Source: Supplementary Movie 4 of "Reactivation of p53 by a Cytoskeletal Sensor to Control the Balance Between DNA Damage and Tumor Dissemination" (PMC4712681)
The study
The authors use human melanoma cell lines on and in collagen, and tumours in mice, to study how the actomyosin cytoskeleton of migrating cells relates to oxidative stress and DNA damage. One protein they test is PIG3 (TP53I3), a p53-induced oxidoreductase.

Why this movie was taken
It shows in culture the cells made for the mouse tumour imaging. They are A375M2 human melanoma cells, a line the authors describe as very contractile, stably transfected with GFP and wild-type PIG3, on a thick layer of atelopeptide bovine collagen I. A companion movie shows empty-vector control cells; it is not in this file. Single panel: transmitted-light image in grey with GFP in green. GFP marks transfected cells and is not a reporter of PIG3 activity. 10x objective. The printed clock runs from 00:00:00 to 19:00:00, read as hours:minutes:seconds; the interval is not stated, but is probably about 10 min. Scale bar 20 µm.

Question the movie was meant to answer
What shapes do melanoma cells overexpressing PIG3 take on collagen, and how do they move over time?

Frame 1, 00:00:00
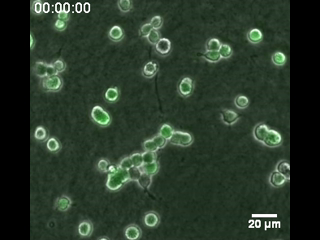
These A375M2 melanoma cells rest on a thick, soft mat of collagen I fibres, where shape is largely a balance between two forces. Myosin II, activated through Rho-ROCK signalling, tightens the cortex and rounds the cell, while actin-driven protrusion and integrin adhesion to collagen stretch it out. In other work, strongly contractile melanoma cells like these stay round, bleb and move in an amoeboid way, while weaker contractility favours elongated, adhesive, mesenchymal-type movement. PIG3, a p53-induced oxidoreductase, has been linked to reactive oxygen species production and DNA damage signalling. The test is whether cells carrying extra PIG3 keep the rounded state or elongate, and how they travel.

At the start the rounded state dominates: most cells are compact, phase-bright spheres roughly 10-12 µm across, single, paired or in chains, as expected with high cortical tension and little spreading. A few depart from it. One cell in a trio extends a short tapered process, a solitary cell is angular with pointed corners, and a cell at the edge of the large cluster sends a dark process onto the matrix. GFP brightness varies between cells, so expression of the construct probably does too, though GFP does not measure PIG3. One frame cannot show whether the round cells are settled or still attaching.

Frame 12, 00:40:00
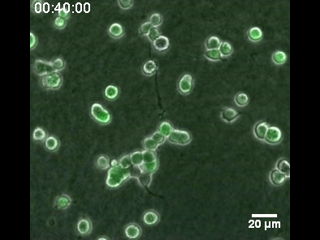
The population mostly holds its rounded state, which suggests that cortical tension still outweighs spreading in most cells. Neighbours keep their places apart from a shared shift of the whole field, so almost no cell has migrated.

The exceptions change shape without moving their bodies. The cell at the edge of the large cluster lengthens its dark process along the matrix from about 11 to 17 µm, and the dim cell beside it looks flatter and less phase-bright, as if spreading. In the trio, the tapered process shortens while a stub appears on the opposite side of the same cell, so protrusion there is reversible. One solitary cell loses a small surface bump, possibly a retracting bleb, and an overlapping pair rounds into two clearer spheres.

A thin dark strand, about 30 µm long, runs from a round cell toward the cluster. Where it ends, just above a dome-shaped cluster cell, a small fork becomes clear by 00:40. That favours a live protrusion probing the collagen over a static fibre, but the fork could belong to the strand or to the dome-shaped cell. No role for PIG3 can be assigned without the control cells.

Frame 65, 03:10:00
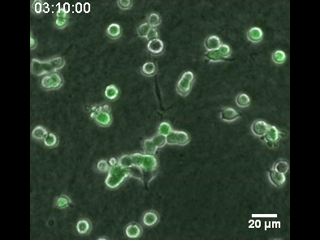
Most cells still hold a rounded, high-tension state and barely move, but two new behaviours appear in a minority: spreading and violent breakdown of the cell surface.

In the trio, the lower cell flattens against the collagen and extends thin dark processes along it, so protrusion and adhesion are probably gaining on cortical contraction there. One cell of the pair at the field's edge also becomes pointed. Elsewhere protrusion stays reversible: the large cluster's edge cell shortens its long process to roughly 6 µm by 03:10. The fork between the dark strand and the dome-shaped cluster cell keeps changing its branches, which strengthens the case for a live process.

In an elongated doublet, the dimmer half breaks into small vesicles between 02:00 and 02:20, while its brighter partner stays smooth. This abrupt fragmentation suggests apoptosis, though there is no death marker. Between 03:00 and 03:10 a bright cell in another pair, smooth until then, erupts into irregular knobs, which could be early death or vigorous protrusion. Neither can be attributed to PIG3 without controls.

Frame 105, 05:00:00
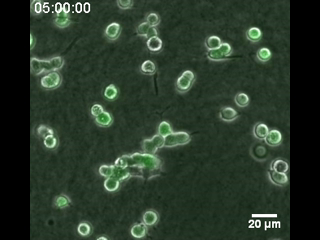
Several cells pass through strong surface blebbing, and blebbing does not always end in fragments. The knobbly cell swells into a cluster of blebs by 03:40. A large, dim, GFP-containing body pulls clear of it between 03:20 and 03:40 and settles about 15 µm away, out of focus. It was probably shed by the blebbing cell, although a loosely attached neighbour could look alike. The rest compacts into a smooth, GFP-rich sphere by 04:20. The cortex may have regained control, but dying cells can also round up after blebbing. In the doublet, the vesicles likewise gather into one granular round body by 03:30; death there is likely but unproven. In a pair across the field, one cell turns irregular and dim from about 03:20.

The spread trio cell withdraws one side and lengthens a process on the other, a sign of polarity. The dark strand shortens by 03:40 and leaves the fork behind on the dome-shaped cluster cell, so the fork is probably that cell's own process. The cluster's edge cell has nearly withdrawn its long process by 05:00.

One round cell moves about 10 µm between 04:40 and 05:00 while staying spherical, consistent with amoeboid movement or passive rolling.

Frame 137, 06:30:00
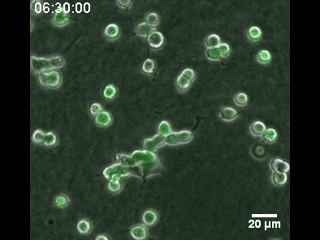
Protrusions now retract more often than they persist, so contractility seems to keep returning cells to the round state. The trio cell loses its long process between 05:10 and 05:30 and stays compact, which weakens the earlier reading of polarity. The dark strand shortens toward the round cell beside it, supporting its origin there, while the fork stays on the dome-shaped cluster cell. The spread cell at the field's edge also rounds up. Two cells resist. The angular solitary cell has become lemon-shaped but keeps two pointed ends, so adhesion probably still holds it. The cell at the cluster's far tip roughly doubles its process to about 13 µm without pulling its body forward.

In the large cluster, a granular body with little GFP swells into a pale sphere by 05:40, then collapses to a granular remnant by 06:20. That sequence suggests membrane failure in a dying cell. The pair cell that blebbed from 03:10 and then compacted turns knobbly with speckled GFP by 06:00, so its smooth phase was not clearly a recovery.

The dim body it probably shed stays round and out of focus; whether it is an intact cell or a large membrane-bound fragment is open.

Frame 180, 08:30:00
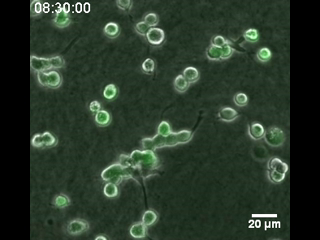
Protrusion regains ground, though most cells stay round and in place, so the earlier reading that contractility keeps winning holds only for part of the population. Beneath the large cluster, the edge cell's withdrawn process regrows from about 06:30, its tip advancing roughly 11 µm per hour, until it is about 25 µm long and reaches a neighbouring pair by 08:30. Actin-driven growth along a collagen fibre is a likely mechanism. The trio loses its short process by 07:30 and sends broader, branching ones from another side, so it redirects protrusion without migrating. A solitary round cell flattens by 07:10 and shifts a few micrometres. In the central doublet, two bodies that overlapped from the start draw apart into touching spheres by 08:30.

The bright cell beside the trio blebs violently from 07:30 to 08:20, then compacts. The trio's process reaches it over the same period, but that timing does not show cause, and its survival is uncertain.

The speckled pair cell swells from 07:40 into a pale disc by 08:10, losing its bright edge and much of its GFP. This looks like membrane failure about five hours after its first blebbing, as in secondary necrosis of apoptotic cells elsewhere (PMC8720079). The dim body nearby fades to a faint disc, although focus could contribute.

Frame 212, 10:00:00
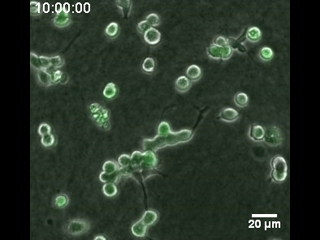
Death-like fragmentation now reaches the partner of the cell that broke up around 02:00. This bright, GFP-rich sphere is smooth at 08:40 but a mass of vesicles by 09:00, and it is still fragmented at 10:00. Such abrupt breakup fits apoptosis, where caspase-cleaved ROCK1 drives forceful contraction and blebbing in other cells (PMC8087448), but there is no death marker. The hours between the two argue against one simultaneous trigger. By 10:00 a cell near the field's edge also turns knobbly; its fate is open.

Tension also reshapes living-looking cells. The elongated end of the large cluster breaks into round lobes between 08:40 and 09:00, probably adjoining cells rounding up, although division is possible. A separate pair pivots roughly 90° while staying joined, so rounded cells move without obvious protrusions.

Elsewhere, adhesion persists: the long process beneath the cluster still spans to the pair, and the process at the cluster's far tip becomes forked. The bright cell beside the trio has a smooth edge again and keeps its GFP, but the GFP inside it stays mottled, so recovery and slow death both remain possible.

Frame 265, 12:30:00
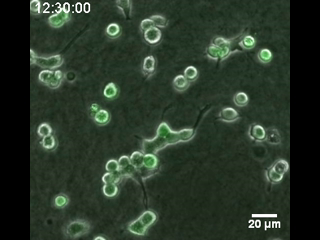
Strong blebbing again gives way to rounding, but rounding alone does not establish survival. The GFP-rich cell's vesicles gather into one round, granular body by 10:50, while the remains of its long-fragmented partner dwindle to a small vesicle cluster beside it. The body keeps its GFP, so its membrane is probably intact, though a dying cell could also compact this way. In the pair that pivoted, the brighter cell blebs violently from 11:20 to 12:00 and is nearly round by 12:20. The knobbly cell near the field's edge has shed a dark, round body that lies clear of it by 11:00.

The swollen, speckled cell instead loses its remaining GFP and collapses to debris between 11:00 and 11:10, strengthening the reading of membrane failure and death.

Adhesion advances elsewhere. One cell of the trio near the old dark strand flattens to a point, and the cell that had withdrawn that strand elongates and extends a short process again. Flattened cells at the field's edge have lengthened a straight process to about 24 µm. After 12:20 the bright cell beside the branching trio shrinks slightly and jumps about 8 µm toward it, leaving faint GFP specks behind. Traction through the trio's process could have pulled it, but active movement is equally possible. Most bodies still stay in place.

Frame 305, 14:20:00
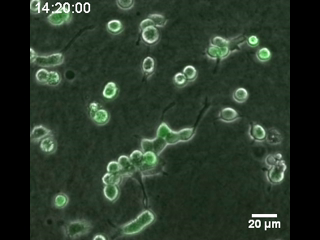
One rounded cell shrinks while staying spherical, which suggests water and ion loss, a hallmark of apoptosis in other cells (PMC7723978). The bright cell beside the branching trio, which blebbed at 07:30-08:20, has narrowed from about 11 µm at 11:40 to about 8 µm, so slow death now seems likelier than recovery, although there is no death marker. The central pair behaves differently. One member contracts abruptly between 13:30 and 13:40, from about 13 to 10 µm, and turns more refractile, as its partner did before 12:00. Such quick steps in both cells fit cortical contraction better than gradual apoptotic shrinkage.

Breakdown is faster in a pair at the field's edge: its GFP-poor member becomes irregular, then breaks into vesicles between 13:40 and 14:00. In contrast, the knobbly doublet resolves by 13:20 into one smooth and one granular sphere.

Adhesion continues in others. The pair beneath the large cluster stretches into a straight rod nearly 30 µm long, the unblebbed member of the pivoting pair flattens after 13:20, and thin processes elsewhere lengthen, while their cell bodies barely travel. A tapered cell at the field's edge rounds up between 13:00 and 13:20, so protrusion remains reversible.

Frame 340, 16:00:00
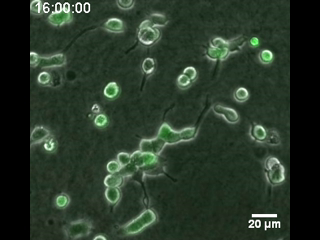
Shape control now diverges sharply between neighbours. The lemon-shaped solitary cell, pointed since the start, withdraws its points and is round by 15:30, then stretches into a smooth club about 24 µm long by 16:00, though it has barely travelled. Rounding before elongation could mean division or a pressure-driven extension. Thin processes instead lengthen slowly from the trio near the old dark strand, the solitary cell beside it and the large cluster, consistent with actin growth along collagen. The round cell beside that trio flattens and tapers, meeting a long strand by 16:00. That strand has grown over hours from the flattened cells at the field's edge, from about 12 µm at 03:00 to 33 µm, so it is probably their process.

In the doublet next to those flattened cells, the granular cell, which began blebbing at 10:00, loses its GFP and collapses between 14:50 and 15:10, supporting membrane failure and death. A cell at the large cluster's end blebs violently from 14:50 to 15:30, yet is smooth by 15:50 and keeps its GFP. Its cortex may have resealed, but other cells died after compacting like this.

The shrunken cell beside the branching trio contracts further. The central pair's smaller member regains some size. The fragmented member of the edge pair recompacts, but its survival is uncertain.

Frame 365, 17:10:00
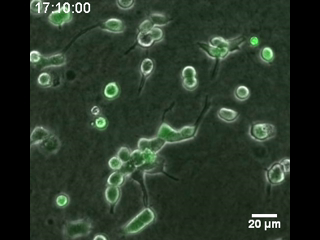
The solitary club-shaped cell probably attempts a division that fails, or squeezes itself with a contractile cortex. After rounding at 15:30 and elongating at 16:00, it pinches by 16:20 into two near-equal lobes joined by a thin neck. The dumbbell pivots, its lobes draw together by 16:50, and by 17:10 they form one body about 15 µm long. That sequence fits an actomyosin furrow that regresses. Chromosomes are unseen, and two overlapping daughters could look alike.

In the pair that pivoted, the cell that blebbed at 11:20 and re-rounded swells by 16:30 into a dim, granular disc, favouring membrane failure and death about five hours after blebbing. Across the field, the intact member of the first pair to bleb reaches over its dead partner's remnant after 16:50, its edge curving round it. Engulfment is likely, since melanoma cells can phagocytose other cells (PMC10453162), but overlap is possible. One GFP-bright cluster cell turns knobbly by 17:10.

The last GFP-rich cell of the early doublet, fragmented at 09:00 and then compact, has shrunk to a bright sphere about 9 µm wide. The branching trio sends out another process opposite its existing branches, without migrating. The central pair pivots while joined.

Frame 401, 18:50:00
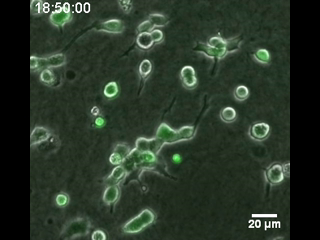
Contractility, adhesion and death continue side by side, and most cells still barely travel. The solitary cell that pinched and re-merged draws in its remaining point and becomes one smooth sphere by 18:00, which favours a regressed furrow or cortical squeezing over two daughters.

The long process beneath the large cluster releases the rod-shaped pair between 17:20 and 17:40, recoiling about 12 µm to a small bulb. The pair stays elongated, so the process's pull was not needed to hold that shape.

The shrunken bright cell beside the branching trio shifts by 18:20, then leaves. A matching sphere lies about 43 µm away at 18:40 and beside the cluster at 18:50, more than 100 µm along one straight path. It probably lost adhesion and drifted, consistent with death rather than migration.

The dim disc loses its GFP and collapses by 18:00, as a cell at the field's edge fragments. The knobbly cluster cell recompacts, while the cluster-end cell that blebbed at 14:50 turns granular by 18:50. The granular remnant now lies inside its neighbour's single bright outline from 17:50, and that cell has widened, so engulfment is more likely than overlap.

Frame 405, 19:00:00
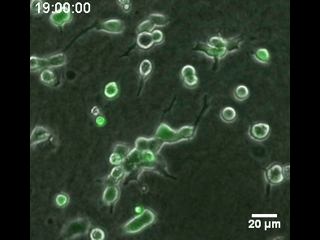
The shrunken, GFP-bright sphere is almost certainly being carried passively: it leaves the cluster's side and reappears against the rod-shaped pair about 50 µm away in ten minutes, continuing in the same direction. That pace, about 5 µm/min, is fast for a crawling melanoma cell. Attached neighbours hold their places, so lost adhesion explains the move better than amoeboid migration. Its retained GFP suggests an intact membrane, though this does not show that it is alive.

Attached cells change little. The branching trio's older straight process shortens by roughly 5 µm in ten minutes, while its newest one holds its length, so retraction is local to one process. The central pair's two lobes become more distinct, and the longer processes elsewhere persist. The cell fragmented at the field's edge stays fragmented.

Over 19 hours, these PIG3-transfected cells mostly stay rounded, with a minority extending processes that can last for hours but seldom move the body. Blebbed cells usually compact again, but most of those followed later shrink, turn granular or collapse. Whether PIG3 alters this balance requires the empty-vector movie.

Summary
These A375M2 cells balance cortical actomyosin tension, which rounds and blebs them, against adhesion and actin-driven protrusion along collagen. Myosin and adhesion are not labelled here, so this mechanism comes from other work. At 00:00 nearly all cells are rounded, single or clustered. Early protrusions often retract, as in the trio and the dark strand by 06:30. From about 08:30 more processes persist. One beneath the large cluster reaches a neighbouring pair at 08:30 and lets go between 17:20 and 17:40; another grows from about 12 to 33 µm between 03:00 and 16:00. By 16:00 both trios, several solitary cells and the cluster carry processes, and some cells have flattened or become rod-shaped, yet their bodies rarely travel. Cells that break into blebs usually compact again within about two hours, but this is mostly not recovery: several later shrink, turn granular, or swell, lose GFP and collapse (11:10, 15:10, 18:00). The fastest mover, a shrunken GFP-bright sphere (18:30-19:00), was adrift along a straight path. One cell probably engulfs its dead partner's remnant (16:50-17:50).

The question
PIG3-transfected cells are mainly rounded, and a growing minority is tapered, flattened, rod-shaped or branched, as frames at 00:00, 10:00, 16:00 and 19:00 show. Movement is mostly local: blebbing, pivoting (08:40-10:00), extending and retracting processes, and occasional shifts of several micrometres. Sustained migration is essentially absent; cells tracked for ten hours or more typically stray about 4 µm from their start. In the companion empty-vector movie, cells stay rounded or knobbly with no comparable long processes, and stray about as little (roughly 5 µm). So the visible difference is in protrusion and spreading, not in travel. That fits a proposal by authors in this field that ROS made by PIG3 lowers RHO activity and hence contractility (PMC4905421). One field per condition cannot establish cause, some cells die in both movies, and GFP does not measure PIG3 level or activity.

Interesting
1. Protrusion seems uncoupled from travel. Processes last for hours without moving the body, and the rod-shaped pair keeps its shape after release at 17:40. Weak traction, or rear adhesion or tension that resists advance, could explain this. I am confident of the pattern but not of the cause. Traction microscopy with labelled collagen, with and without ROCK inhibition, would test it.

2. Violent blebbing may mark a delayed death. Of eight vesiculating cells followed for over three hours, all but one clearly compacted into a single body, yet none clearly returned to normal. In three, swelling or GFP loss came about five hours after blebbing began (03:10 to 07:40, 10:00 to 15:00, 11:20 to 16:20), as in secondary necrosis (PMC8720079). Cells elsewhere can recover from profound blebbing (PMC10329692), so confidence is moderate. Live caspase, annexin V and membrane-integrity dyes, alongside ROS and DNA damage reporters, would decide.

3. One solitary cell rounds at 15:30, pinches into two lobes at 16:20, re-merges by 17:10 and is a single sphere by 18:00. Failed cytokinesis could leave it binucleate; cortical squeezing is the alternative. Confidence is low from one event. Histone and myosin reporters, with control cells, would decide.

